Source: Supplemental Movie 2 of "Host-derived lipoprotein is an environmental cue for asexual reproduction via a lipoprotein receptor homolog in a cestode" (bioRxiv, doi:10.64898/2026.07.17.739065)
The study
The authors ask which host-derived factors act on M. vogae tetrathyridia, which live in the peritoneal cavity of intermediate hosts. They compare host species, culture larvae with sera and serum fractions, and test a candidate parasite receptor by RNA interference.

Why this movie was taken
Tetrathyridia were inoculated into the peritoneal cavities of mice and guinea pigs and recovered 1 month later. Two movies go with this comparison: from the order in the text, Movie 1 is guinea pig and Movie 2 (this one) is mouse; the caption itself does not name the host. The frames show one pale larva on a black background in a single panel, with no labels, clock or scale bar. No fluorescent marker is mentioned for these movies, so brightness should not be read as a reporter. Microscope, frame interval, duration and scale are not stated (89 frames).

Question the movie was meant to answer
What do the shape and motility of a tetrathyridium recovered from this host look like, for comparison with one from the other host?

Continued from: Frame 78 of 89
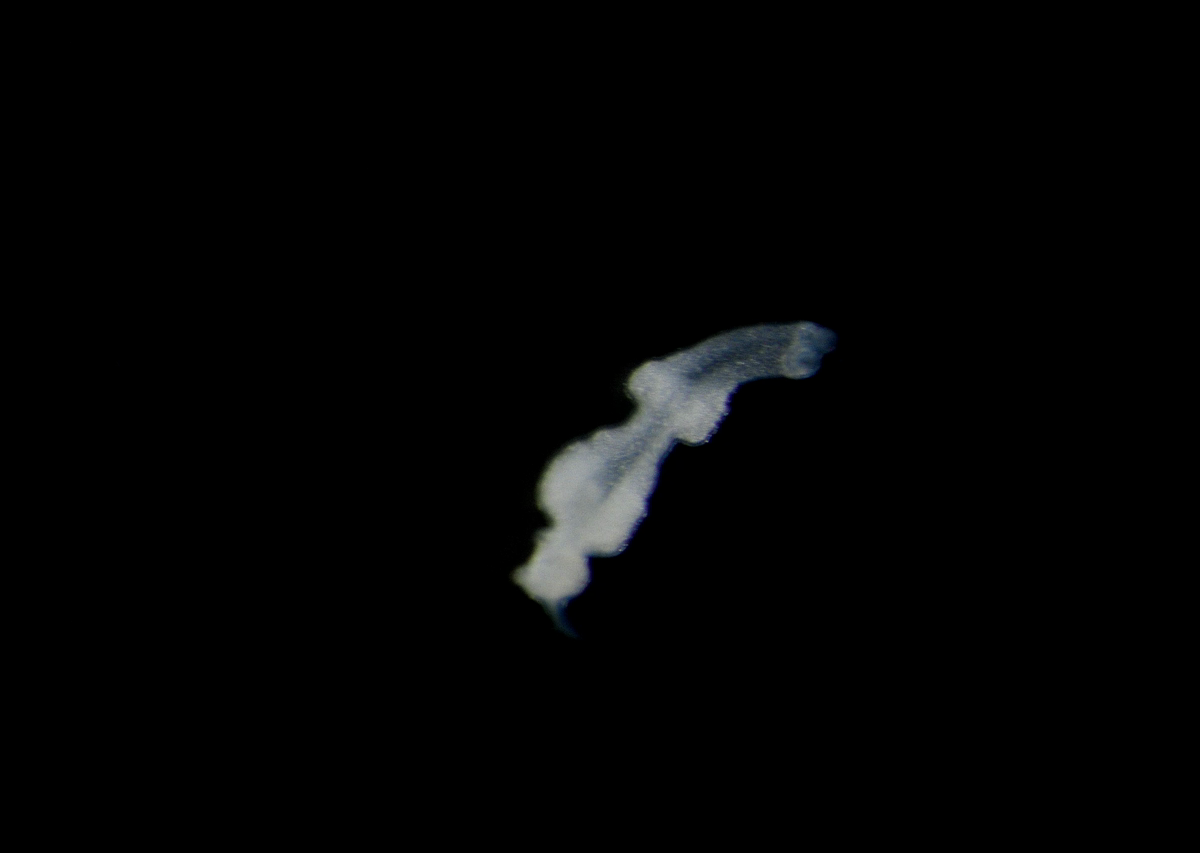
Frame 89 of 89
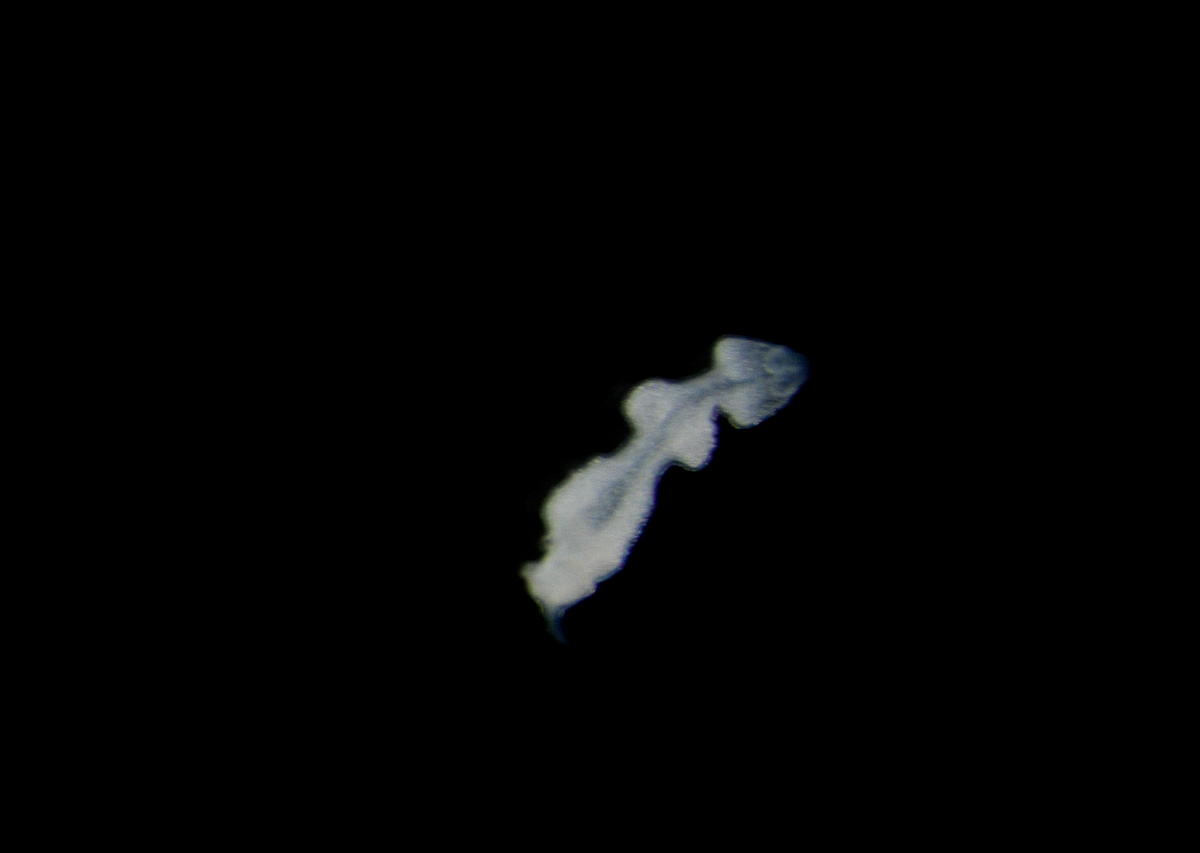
The larva ends its reach by shortening the front of its neck into a second collar. The scolex first flares, then the tissue behind it swells into paired shoulders that sharpen over a narrow stretch of neck, while sucker rims stay visible in the tapering tip. Longitudinal muscle probably shortens this zone while circular muscle keeps the neck behind it narrow. The older collar persists, so the body now looks beaded, but these swellings form by contraction and are not segments.

Farther back, the main waist reaches the tail section and largely opens as its inner shoulder flattens. This completes a slow rearward wave: the constriction began well forward of mid-body and has run out at the tail, where the posterior constriction at the start of the movie also ended. A new collar forms behind the head as the old constriction disappears behind, so the pattern repeats. The midline track now runs through the thick older collar, favouring an internal structure over thin tissue alone.

The head pulls back without the tail advancing. This larva remains vigorously motile, with one visible scolex and no division in this movie.

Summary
A tetrathyridium moves by working muscle against soft tissue. Circular bands squeeze and lengthen a region, longitudinal fibres shorten and thicken it, and the nervous system probably sets the sequence. No clock is given, so times are frame numbers.

Two motions overlap. The front end probes: body length peaks near frames 18, 44, 62 and 79, the last reach the longest, and between them the neck bunches up behind the suckers. Meanwhile bulges and waists travel slowly toward the tail. The main waist has about 65% of the body behind it at frame 1, about a quarter at 45 and a tenth at 78 (estimated from outline, assuming a round body); by 89 it has largely opened at the tail. Total bulk changes little and tissue behind the waist reappears in the bulge ahead of it, so this is peristalsis, with some hindbody shortening added. A second waist starts just behind the scolex near 46 and reaches mid-body by 89, as another collar forms in front.

The larva swings and drifts sideways by roughly a third of its length. The tail is pulled forward briefly (1–12) but ends slightly farther back than it began, so crawling is not shown.

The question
The movie answers this partly. This larva is stout and unsegmented, with one visible scolex bearing suckers (clearest at 43–45) and a thin tail. Its outline depends on muscle activity: lobed at 1, conical in front at 45, beaded at 67 and 89. It is highly motile, repeatedly extending and bunching its neck, bending (23, 78) and passing waists rearward, with little net progress. No division appears, but fission in this species begins between the suckers (PMC2917415), so an early stage could be missed.

In the companion movie, probably guinea pig, the larva is longer, slimmer and smoother, yet it too has one visible scolex and sends a bulge back from its head. Vigorous peristalsis is therefore not special to this host's larva. With one larva filmed closely in each movie and no scale or clock, size, speed, typicality and any effect of the host remain open.

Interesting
1. *Peristalsis without progress.* In earthworm-like crawling, bulges advance the body only where they anchor against a surface. The larva here may lack grip; in mice these larvae do penetrate the intestinal wall (PMC7598923), where tissue would give purchase. I am confident of the rearward wave, less so of the reason. Filming larvae in a gel or between tissue layers would test it.

2. *A small side projection near the tail.* It stays at a similar distance from the tail tip throughout, while its shape changes from pointed shoulder (1, 73–89) to rounded knob (23–67). It is probably a lasting feature reshaped by muscle tone: a fold, a scar, an accessory excretory pore (pores lie in this region, PMC2917415) or adhering host material. A bud is less likely, because later work argued against budding from the rear (PMC2917415). Histology could decide.

3. *A continuous midline track.* At 89 it runs through the thick older collar and the narrow regions on either side, favouring an internal structure, possibly excretory canals. Confidence is moderate that it is anatomical, low on its identity. Staining flame cells and canals, or optical sectioning, would test this.

